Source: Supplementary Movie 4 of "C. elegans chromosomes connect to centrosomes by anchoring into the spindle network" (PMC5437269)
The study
The authors combine electron tomography of whole spindles, live light microscopy and modelling in early C. elegans embryos to ask how microtubules are arranged, which way they point and how they turn over.

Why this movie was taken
A laser is used on a living embryo's spindle to probe its microtubules. Which laser experiment this is remains unsure, because captions and text number the movies differently. It is either photobleaching of a stripe about 2 µm wide near the chromosomes in metaphase (histone::GFP plus γ-tubulin::GFP; caption: 100 ms exposure, 2 frames per second), or laser microsurgery to cut spindle microtubules (γ-tubulin::GFP; caption: 300 ms exposure, one frame every 5 s). The marker names are as printed. One greyscale panel, 12 frames, GFP shown as white; no clock, scale bar or label in the frames seen. Real frame interval, and whether the laser acts before or during the clip, are not known. No other treatment is stated.

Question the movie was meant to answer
What happens to the spindle fluorescence, in place and over time, after the laser is applied?

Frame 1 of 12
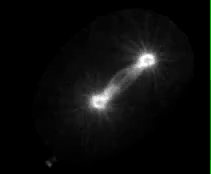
This one-cell C. elegans embryo has its mitotic spindle in anaphase, most likely early to mid. Two centrosomes nucleate microtubules in all directions: astral fibres reach into the cytoplasm, where cortical dynein is known to pull on them, while other microtubules grow inward toward the chromosomes. From other work, most inward microtubules turn over within seconds, and few run the whole way from pole to chromosome. No bright chromosomes appear, whereas the study's other laser clip shows a labelled metaphase plate on a nearly still spindle. That clip fits the bleaching caption, which leaves microsurgery, at one frame every 5 s, for this one. A cut would expose new microtubule ends whose shrinkage can reveal polarity.

Both asters and both half-spindles are well built. The GFP marks fibres radiating from ring-like centrosomes with dimmer cores, so it reports microtubules here, not centrosomes alone. Polymer is densest near the poles and falls off abruptly in the middle, where thin strands along the sides still bridge the halves. That dim zone takes up about a quarter of the spindle length, too wide for a metaphase plate, and is probably the young midzone between unlabelled, separating chromosomes. Earlier laser damage there seems less likely, because the zone is smooth and both half-spindles run unbroken to its edges. The spindle already spans about a third of the cell and sits off-centre toward one end, as expected when stronger posterior pulling displaces it.

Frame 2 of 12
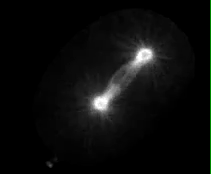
The spindle pivots as a connected unit, most likely because cortical dynein is pulling unequally on the astral microtubules on its two sides. The axis turns by about 7 degrees. The pole nearer the visible cortex swings by almost a tenth of the spindle length while the other shifts less than half as far, and the bend through the middle partly straightens. In the one-cell embryo, such rocking is typical of anaphase and strongest at the posterior pole, so this may be posterior, though its identity is not marked. The poles also separate by about 3%, too little to establish sustained elongation.

The dim middle neither fills in nor clearly widens, and its side strands still join the half-spindles, so this interval shows no clear recovery or new cut. Rocking makes the anaphase reading more likely than metaphase. For a spindle of usual size, this swing would be unusually fast for half a second, suggesting a longer gap between these frames.

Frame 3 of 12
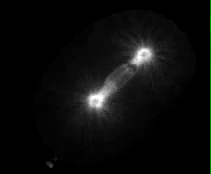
The laser has now cut the half-spindle facing the nearer cortex, leaving a narrow dark gap across fibres that were continuous before. The gap lies about a quarter of the spindle length from the pole, near 4.6 µm if the embryo is 50 µm long, and is only a little over 1 µm wide. That is narrower than a 2 µm bleached stripe and fits microsurgery. Fluorescence in the gap drops to about 45% of its earlier level, and a bright, sharply ended stump stays on the centrosome.

On the chromosome side, a band of polymer survives almost at its former brightness, only some 10–15% dimmer. If plus ends point away from the pole, the cut leaves new plus ends on the stump, where fast shrinkage is expected, and new minus ends on this surviving band. Its survival hints that those ends do not shrink back at once, although a single frame cannot show speed. The opposite half-spindle and both asters persist, so the damage is local.

The poles separate only about 0–3%, without clear recoil. The opposite pole does most of the moving, by about 8% of the spindle length and mainly sideways, while the wounded pole nearly stops. Rocking therefore continues through the cut.

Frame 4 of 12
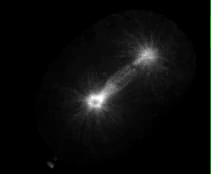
The wounded pole turns back and starts moving the other way across the cell, as expected if the balance of cortical pulling on its astral microtubules reverses during rocking. It shifts about 4–5% of the spindle length sideways, and its partner hardly moves. The poles separate by about 4% and the axis turns by 2–3 degrees. This step is slightly larger than the others, but the blurred pole makes it uncertain, so recoil from a cut remains unproven.

That centrosome also dims by nearly a third and its ring disappears, while its aster still radiates fibres. The pole has probably tilted out of focus, although polymer loss or bleaching could contribute. The opposite pole remains bright and ring-shaped, so fading across the whole field is unlikely.

The stump narrows because one flank loses most of its fluorescence while the other still reaches as far toward the chromosomes as before. Shrinkage of new plus ends on that flank could do this, but tilt could too. The gap is still dark, at about 40% of its level before the cut. The chromosome-side band now fades as well, making the gap's edges less distinct, with a small spot beside it of unknown identity. As the pole is out of focus, this fading cannot be read as minus-end shrinkage. No advancing front is visible, so polarity cannot be inferred here.

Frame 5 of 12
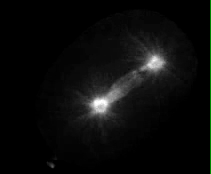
The whole spindle swings sideways across the cell, most likely because cortical dynein is pulling unequally on its astral microtubules. Both poles move in the same transverse direction, the wounded one by about a sixth of the spindle length and its partner by about a twelfth, so the axis turns some 4 degrees. The wounded pole thus speeds up in the direction it had just begun to take. The change in pole spacing is too small to judge, because the wounded pole is coming back from poor focus. The remaining links still carry the two halves together.

The wounded centrosome becomes brighter and more compact, supporting a focus tilt over lasting loss of polymer. Its stump now survives mainly along one flank. The other flank, still bright just after the cut, stays dark although the pole is sharpening, so some of its polymer has probably been lost, as expected if plus ends shrink toward the pole.

The gap is no fuller than before. The chromosome-side band beyond it brightens again, which argues that its fading was partly focus and that a good part of this polymer has outlasted the cut. The midzone itself does not gain fluorescence. No moving depolymerisation front is visible, so polarity stays unresolved.

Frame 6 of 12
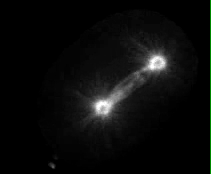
The wounded half-spindle now shows a continuous link along one side, where the stump tapers into the lateral strand on the chromosome side, while a dark pocket remains on the other flank. New microtubules growing from the centrosome, plus ends leading, could have built it. The same centrosome also regains its ring, its dim core and nearly its full brightness, so fibres that survived the cut may simply have come back into focus. Total fluorescence in the gap is still less than half its level before the cut, so any repair is partial at best.

With the pole sharp again, the missing flank of the stump can be judged better: it remains clearly weaker than before the cut, which makes real polymer loss there more likely than tilt alone. The chromosome-side band is again almost as bright as just after the cut, so polymer beyond the gap has persisted for several frames.

The body of the spindle looks narrower, with strands separated by a dim lane, perhaps from rotation about its axis or loss of polymer. Pole spacing grows by only 1–2%. The swing is ending: the wounded pole moves just 3–4% of the spindle length, partly outward, and its partner 5% sideways, so the axis begins to turn back by about 2 degrees. This looks like a turning point of the rocking.

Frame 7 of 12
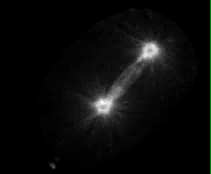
The rocking reverses, and the wounded pole swings back across the cell by about a fifth of the spindle length while its partner barely moves. Cortical pulling probably now wins on the opposite flank of its aster from two frames ago. The axis turns 10–11 degrees, the largest turn so far, so the preceding slow interval was a turning point. A larger swing at the pole nearer the cortex fits the posterior pole, although its identity is unmarked.

The half-spindles pivot together without separating at the damaged site, so the remaining links withstand this motion. The one-sided link persists, and the dark pocket beside it shrinks a little as faint strands on that flank brighten near the centrosome. New growth from the pole could be filling the wound, but rotation about the axis would look similar. The gap as a whole is still less than half as bright as before the cut, and the chromosome-side band is slightly dimmer.

The poles separate by about 3–4%. Added to the earlier steps, the spindle is now some 15% longer than at the start, so it is elongating as in anaphase B despite the damaged half-spindle.

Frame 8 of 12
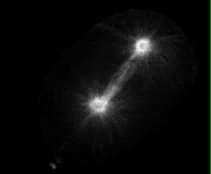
Cortical pulling on the astral microtubules probably still drives the same swing, now carrying both poles in one transverse direction. The wounded pole shifts by about an eighth of the spindle length and its partner by less than half as much, turning the axis about 4–5 degrees further. The middle of the spindle lags slightly behind the poles, as expected if cytoplasmic drag acts on a flexible body. Long, faint astral fibres from the wounded centrosome now reach toward the cortex on both flanks, so its aster still has the contacts that dynein could pull on. Pole spacing hardly changes in this interval, so the wounded side does not give way.

The link at the wound stays one-sided, and its root at the centrosome is dimmer and thinner than before. The other flank holds only diffuse polymer, so my suggestion that new growth was filling it gains little support. The spindle body looks narrower, with a more distinct central strand. Microtubules may be bundling along the surviving connection, but rotation about the spindle axis or a focus change would look similar. No depolymerising front is visible.

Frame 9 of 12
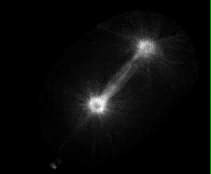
The rocking reaches another turning point: the wounded pole stops and starts back, while its partner is still finishing the last swing. The poles therefore move in opposite transverse directions, about 4% and 2% of the spindle length, and the axis turns back by roughly 3 degrees. A reversal after a fast swing is what antagonistic cortical pulling, opposed by a centring force, is thought to produce in this embryo. Long astral fibres still run from the wounded centrosome toward the cortex.

Pole spacing grows about 2%. Together the steps now add nearly a fifth to the starting length, so anaphase elongation is well supported, though tilt contributes uncertainty.

The wounded centrosome dims and loses its ring while its partner's ring sharpens, as expected if the spindle tilts through focus, not if GFP bleaches everywhere. The one-sided link still joins that centrosome to the central strand, while the other flank remains diffuse. The connection is therefore lasting, but total fluorescence at the gap is about 40% of its level before the cut, no higher than just after it. Neither fuller repair nor a depolymerising front is visible.

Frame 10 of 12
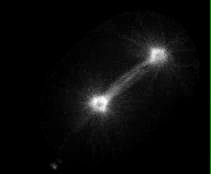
The wounded pole swings back the other way by almost a fifth of the spindle length, probably because cortical dynein now pulls hardest on the flank opposite to the last swing. Its partner shifts only about 3%. The axis turns roughly 10 degrees, as much as in the largest earlier turn but in the reverse direction. The same direction of swing was seen five intervals ago, so the rocking is regular, with a cycle of five to six frames, or 25–30 s at 5 s per frame. That is somewhat slower than the 18 s or so reported for this embryo [PMC13712525], whereas half-second frames would make it several times too fast. Pole spacing grows by no more than 1–2%.

The damaged half-spindle follows its pole and bows very slightly, its body lagging behind the direction of motion, as expected if cytoplasmic drag bends a flexible link. That link therefore still carries load. It remains one-sided near the wound, with a small dark pocket beside it and faint strands reaching toward the other flank, so repair still looks incomplete.

The wounded centrosome brightens and partly regains its ring, again pointing to tilt through focus. No depolymerising front appears, so polarity remains unresolved.

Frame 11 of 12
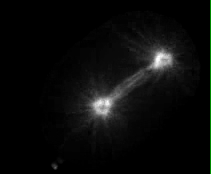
The wounded pole keeps swinging in the same direction, probably because cortical dynein still pulls harder on one flank of its aster, but the movement slows as it nears the next turning point. That pole shifts by about a twelfth of the spindle length and its partner by about half as much in the same direction, so the axis turns only about 2 degrees. Pole spacing changes little, so elongation does not clearly advance in this interval. The body still bows slightly toward the trailing side, consistent with drag on a flexible link.

Astral fibres on the trailing flank of the wounded centrosome now look longer and more distinct. Their plus ends may have grown into the space the pole left behind, or they may have tilted into focus.

The wound link remains a thin, one-sided taper beside a dark pocket, and the gap is about as dim as at any time since the cut. The spindle body shows two clearer strands. The unwounded half-spindle has lost over 40% of its starting fluorescence in gradual steps, while its centrosome stays nearly as bright, so polymer there is probably being lost as anaphase proceeds, though rotation or tilt may contribute. Repair has not visibly advanced, and microtubule polarity remains unresolved.

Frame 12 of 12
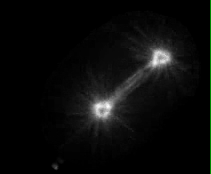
The swing ends and the wounded pole begins to turn back, moving only about 1–3% of the spindle length, while its partner moves about 4% sideways and outward. The axis turns back by about 3 degrees, a third turning point in the rocking since the cut, so cortical pulling probably still alternates between the flanks of the wounded aster. Pole spacing grows about 2–3%, bringing the spindle to nearly a quarter longer than at the start, as expected for continuing anaphase elongation. The body keeps its slight bow.

Both centrosomes now show clear rings around dim cores, a little wider than at the start, and the wounded one looks angular. Astral pulling could be deforming it, but both may partly be better focused. The partner also shows a long astral fibre on its leading flank, newly grown or newly in focus.

The wound link persists as a one-sided taper, with only faint polymer across the pocket. The gap holds about 40% of its fluorescence before the cut, as it did just after the cut, even though the wounded pole is again well focused. Over the clip, a damaged half-spindle thus stays mechanically connected without clearly refilling. No shrinking front was captured, so polarity and turnover rate cannot be read here.

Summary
This one-cell *C. elegans* anaphase spindle behaves as two asters joined by a turning-over microtubule body, rocked and stretched by pulling forces, most likely cortical dynein acting on astral plus ends. In frames 1–2 the intact spindle pivots. By frame 3 a narrow cut crosses one half-spindle about a quarter of the spindle length from its pole. The pole neither recoils clearly nor detaches, and a thin one-sided link is evident from frame 6 to 12. Meanwhile the wounded pole rocks regularly, reversing near frames 3, 6, 8 and 11, and swings about three times as far as its partner, as a posterior pole would. The spindle grows about 23%, most steadily through the swings. The study's other laser clip shows labelled metaphase chromosomes, so bleaching belongs there and microsurgery at 5 s per frame belongs here. At 5 s, for a 50 µm embryo, elongation is about 70 nm/s, close to the 80 nm/s of uncut embryos [PMC4557309], and the rocking cycle is about 30 s, against roughly 18 s reported [PMC13712525]. Half-second frames would make both far too fast.

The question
Partly answered. Between frames 2 and 3, fluorescence in a gap just over 1 µm wide falls to about 45% of its former level. It does not clearly refill: at frame 12 it is still about 40%, although the uncut half-spindle also loses nearly half its signal over the clip. The link seen at frame 6 appears as the pole returns to focus, so surviving fibres explain it as well as new growth. Polymer on the chromosome side of the cut persists at frames 3, 5 and 6, while the pole-side stump loses one flank by frame 5. That asymmetry hints that new plus ends shrink and new minus ends hold, but tilt could mimic it. No moving front was caught, so polarity and turnover rate cannot be read.

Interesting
1. Both centrosomes look roughly a tenth wider by frame 12, and the wounded one is angular. In this embryo, pericentriolar material weakens at anaphase onset [PMC7147112], then expands and is deformed by cortical pulling [PMC5829501], so this may be an early sign. Confidence is low to moderate, because focus changes. Test: image SPD-5 in 3D with and without GPR-1/2 depletion, using a tag that preserves normal flattening.

2. The spindle elongates at nearly its normal rate despite a damaged half-spindle. In other work, cutting the central spindle speeds pole separation [PMC12621997]. Here the cut probably left the main load-bearing connection in place. Confidence is moderate for the motion, low for the mechanism. Test: cut the same spindles either beside the pole or in the midzone, and track both poles in 3D.

3. The unwounded half-spindle loses nearly half its fluorescence while the midzone loses only about a sixth, narrows and resolves into two strands by frames 11–12. Midzone bundles may be forming as pole-to-chromosome polymer declines. Confidence is low, because rotation could mimic this. Test: image tubulin, histone and SPD-1 together in uncut embryos.

